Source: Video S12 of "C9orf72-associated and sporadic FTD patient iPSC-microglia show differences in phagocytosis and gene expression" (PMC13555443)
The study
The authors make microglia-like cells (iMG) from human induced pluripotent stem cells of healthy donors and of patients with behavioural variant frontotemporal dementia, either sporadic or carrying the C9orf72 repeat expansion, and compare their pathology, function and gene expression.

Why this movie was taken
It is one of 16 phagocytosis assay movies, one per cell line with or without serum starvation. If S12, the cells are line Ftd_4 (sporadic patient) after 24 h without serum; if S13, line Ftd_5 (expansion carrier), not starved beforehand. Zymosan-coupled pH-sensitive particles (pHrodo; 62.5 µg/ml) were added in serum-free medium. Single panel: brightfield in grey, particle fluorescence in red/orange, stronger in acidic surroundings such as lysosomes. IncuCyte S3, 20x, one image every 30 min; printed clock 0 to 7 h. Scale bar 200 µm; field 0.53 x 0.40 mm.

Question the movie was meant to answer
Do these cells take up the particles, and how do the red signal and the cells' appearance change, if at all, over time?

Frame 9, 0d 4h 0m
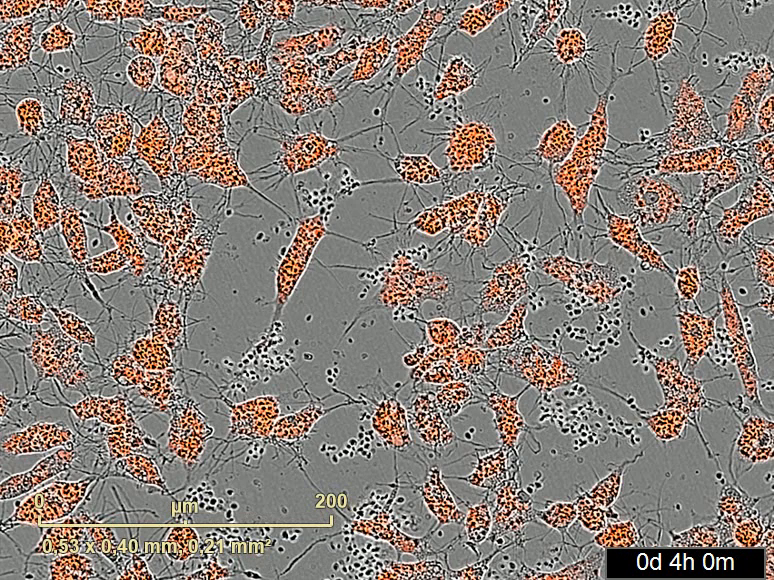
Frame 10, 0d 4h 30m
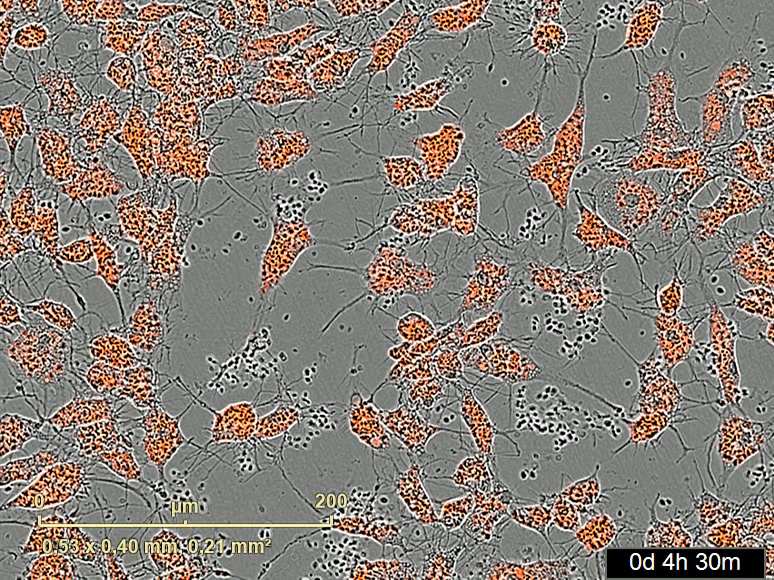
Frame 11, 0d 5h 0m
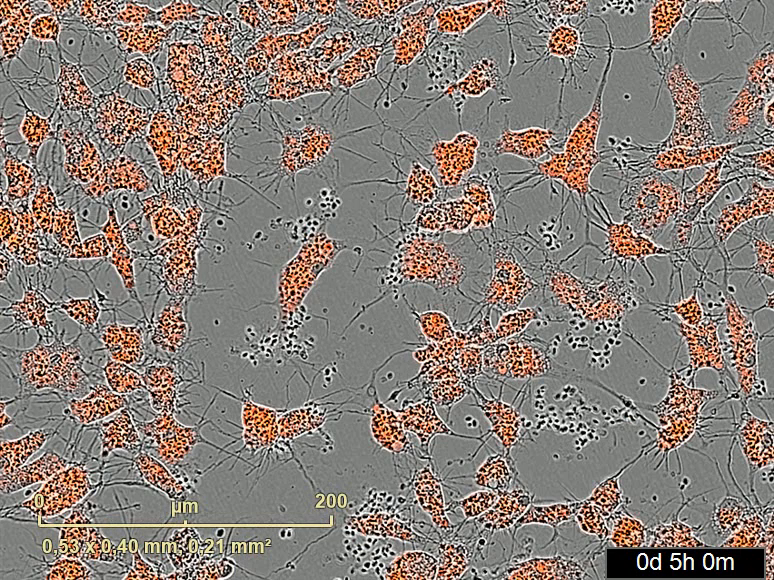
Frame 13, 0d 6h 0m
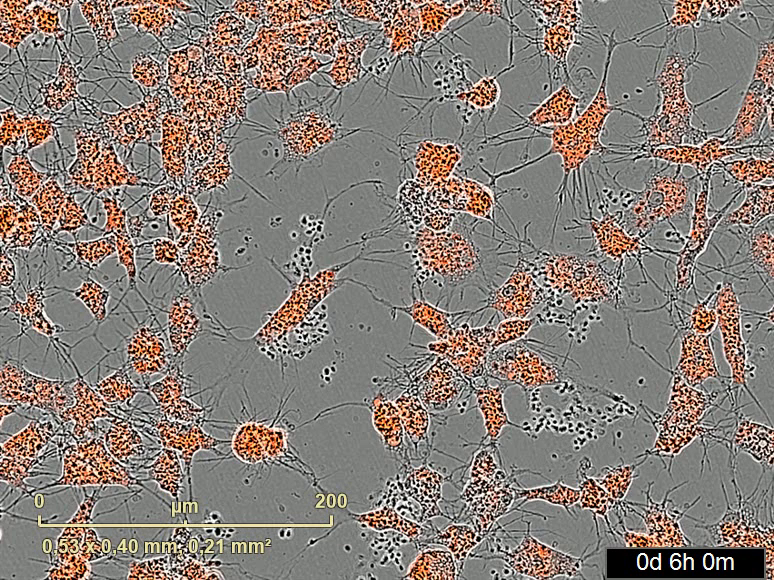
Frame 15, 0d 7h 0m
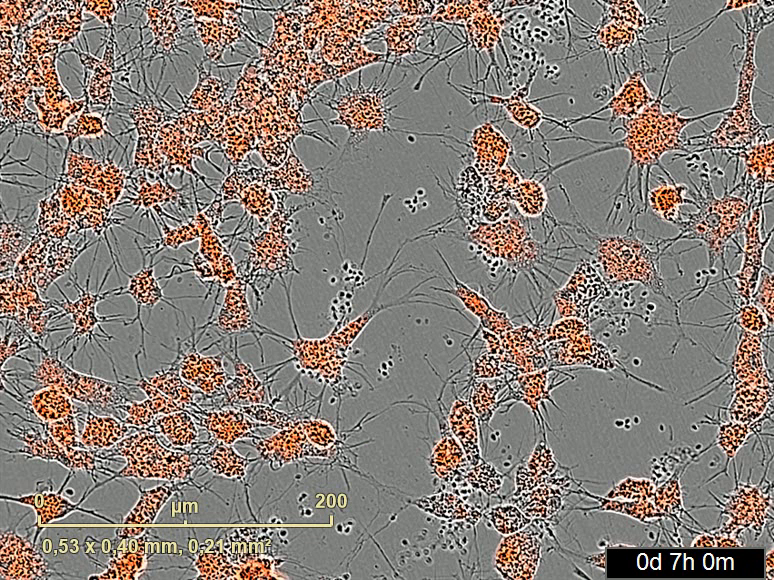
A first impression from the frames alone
Compact patches of densely packed, pHrodo-dark granules appear within or against groups of bright loaded cells. Seen: from 5 h 30 min to 7 h a body-sized mass of dark granules sits among bright round cells in the central group. At the edge of that group a signal-filled body at 5 h 30 min has almost no signal at 6 h. Early cargo, by contrast, became bright within 30-60 min. Inference, in competing forms: late cargo in cells whose acidification is saturated or delayed; loss of phagosomal acidity or membrane integrity in an overloaded cell; a cell corpse or extruded cargo; or a free clump pulled in between cells. Loss of acidity or release of eaten cargo would be the most novel, but 30 min sampling does not preserve cell identity.

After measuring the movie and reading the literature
Some particle-filled microglia lose their acid signal
Late in the movie at least two cells packed with glowing swallowed particles appear to lose most of their acid-dependent glow within an hour while still looking granular, and one cell in a healthy-donor movie does the same.

What cannot be tested comes first: this movie has no reference dye, viability dye or membrane-damage marker, and one image per 30 min. Loss of acidity, cell death and even retention of cargo are therefore inferences.

Microglia here eat yeast-wall particles whose dye glows in acid. The first reader saw dark granular bodies among bright cells late on. They are there. Following places backwards, two cells in this movie appear to go from bright to dark, and a third less securely. In the central group a round cell is bright until 5 h 30 min; the body in its place has one fifth of its signal at 6 h and a tenth at 6 h 30 min. In the lower group an elongated cell, separate until 5 h 30 min, falls in mean red from 36 to 14 to 7. Moving outlines by 5 pixels leaves both drops. Isolated cells normally change little per step (55 steps, median ratio 1.00, 1st percentile 0.64).

If cells had merely changed places, group totals should hold. They fall: the central cluster by a third in an hour, the lower region by about half. This argument has limits. The cluster was already declining, its second fall is larger than the dark body can explain, the lower box is slightly smaller in the low frames and its signal partly returns at 7 h, and the lower cell's outlined area shrinks. Fading and overlay clipping are unlikely, because neighbours keep their mean signal and mid-grey pixels agree.

One of five other movies gives a clear single case, in a healthy-donor line. A round cell is bright at four time points, with one dip and recovery, then dark at 6 h 30 min and 7 h with its outline intact; the cell it touches does not gain the lost red. So the event is not confined to patient cells. Its frequency is unknown, and dark bodies in the other four movies were not traced.

The most likely cause is a dying or leaky cell, though no swelling or break-up was seen. Loss of acidity in a living cell is the most novel possibility and is rated 15%. Unfed cells are just as granular, so the granules need not all be cargo.

The paper does not report it in the passages read; Figure 6 shows group averages rising to 7 h. The nearest opened paper shows single Cryptococcus phagosomes gaining and then losing acidity, with membrane damage, while baker's yeast phagosomes stayed acidic. What remains new is apparent cell-wide loss with inert cargo in three followed cells.

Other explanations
1) Identity swap, about 13%: the bright cell leaves and a poorly loaded one takes its place. Against: the red missing from cluster and lower region is not found in the measured neighbours; the mmc6 cell is separate until f13. For: 30-min sampling, contacts, hand outlines, and windows that halve in red through probable migration in all six movies (0.2-3.8%).
2) Free clump pulled in, about 6%. Against: nearby free clumps are too small or remain in place, and are mostly looser (1.2-2.4 minima/100 px versus 2.4-3.2 in the dark mass; the ranges touch). For: free particles lie beside the lower cell and spindle and may cover part of them.
3) Extruded cargo left in place, about 4%: persistent outlines speak against it; no membrane marker.
4) Late cargo not yet acidified, about 3% as sole cause: it lowers mean red but should not remove integrated red. It may explain other dark areas, such as (590,290), which was not traced.
5) Focus, bleaching or display, about 2%: neighbours in the same frames stay bright and mid-grey pixels agree.

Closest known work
PMC9538179 (opened, keyword passages) is the nearest: pHrodo-labelled yeasts in THP-1 macrophages. Some Cryptococcus phagosomes acidify and then lose acidity, and a membrane-damage reporter shows permeabilisation; S. cerevisiae phagosomes stayed acidic throughout imaging (at least 180 min). Same: pHrodo on yeast, loss after gain. What is left as new: apparent whole-cell loss with inert yeast-wall particles, after about 5.5 h, in iPSC microglia; but cause unproven and imaged later than that paper's window.
Abstract or opening only: PMC8527836, overloaded microglia pass alpha-synuclein to neighbours, whereas here group totals fall; PMC3032735, silica kills macrophages; PMC10121169, C9orf72 microglia phagocytosis, the Banerjee 2023 study.

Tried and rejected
Field-wide dark fraction: mask included processes and free particles; uninformative. Automatic body matching: a null for isolated cells only; it did not pick up the followed main cells, and its own low-ratio steps (5 of 455 in six movies) were not inspected. Three extra folders it listed (other3, other10, other16) were not opened by me and are unused. 90-px windows: large drops occur in all six movies, so window drops alone are no evidence. Packed-dark-area scan: the main movie has the largest area (945 px), but dark bodies occur in others, some sparsely loaded or shrunken. Disease specificity: not supported, since a healthy-donor movie has a case. Searches found no report of this exact event; they cover titles and abstracts only.

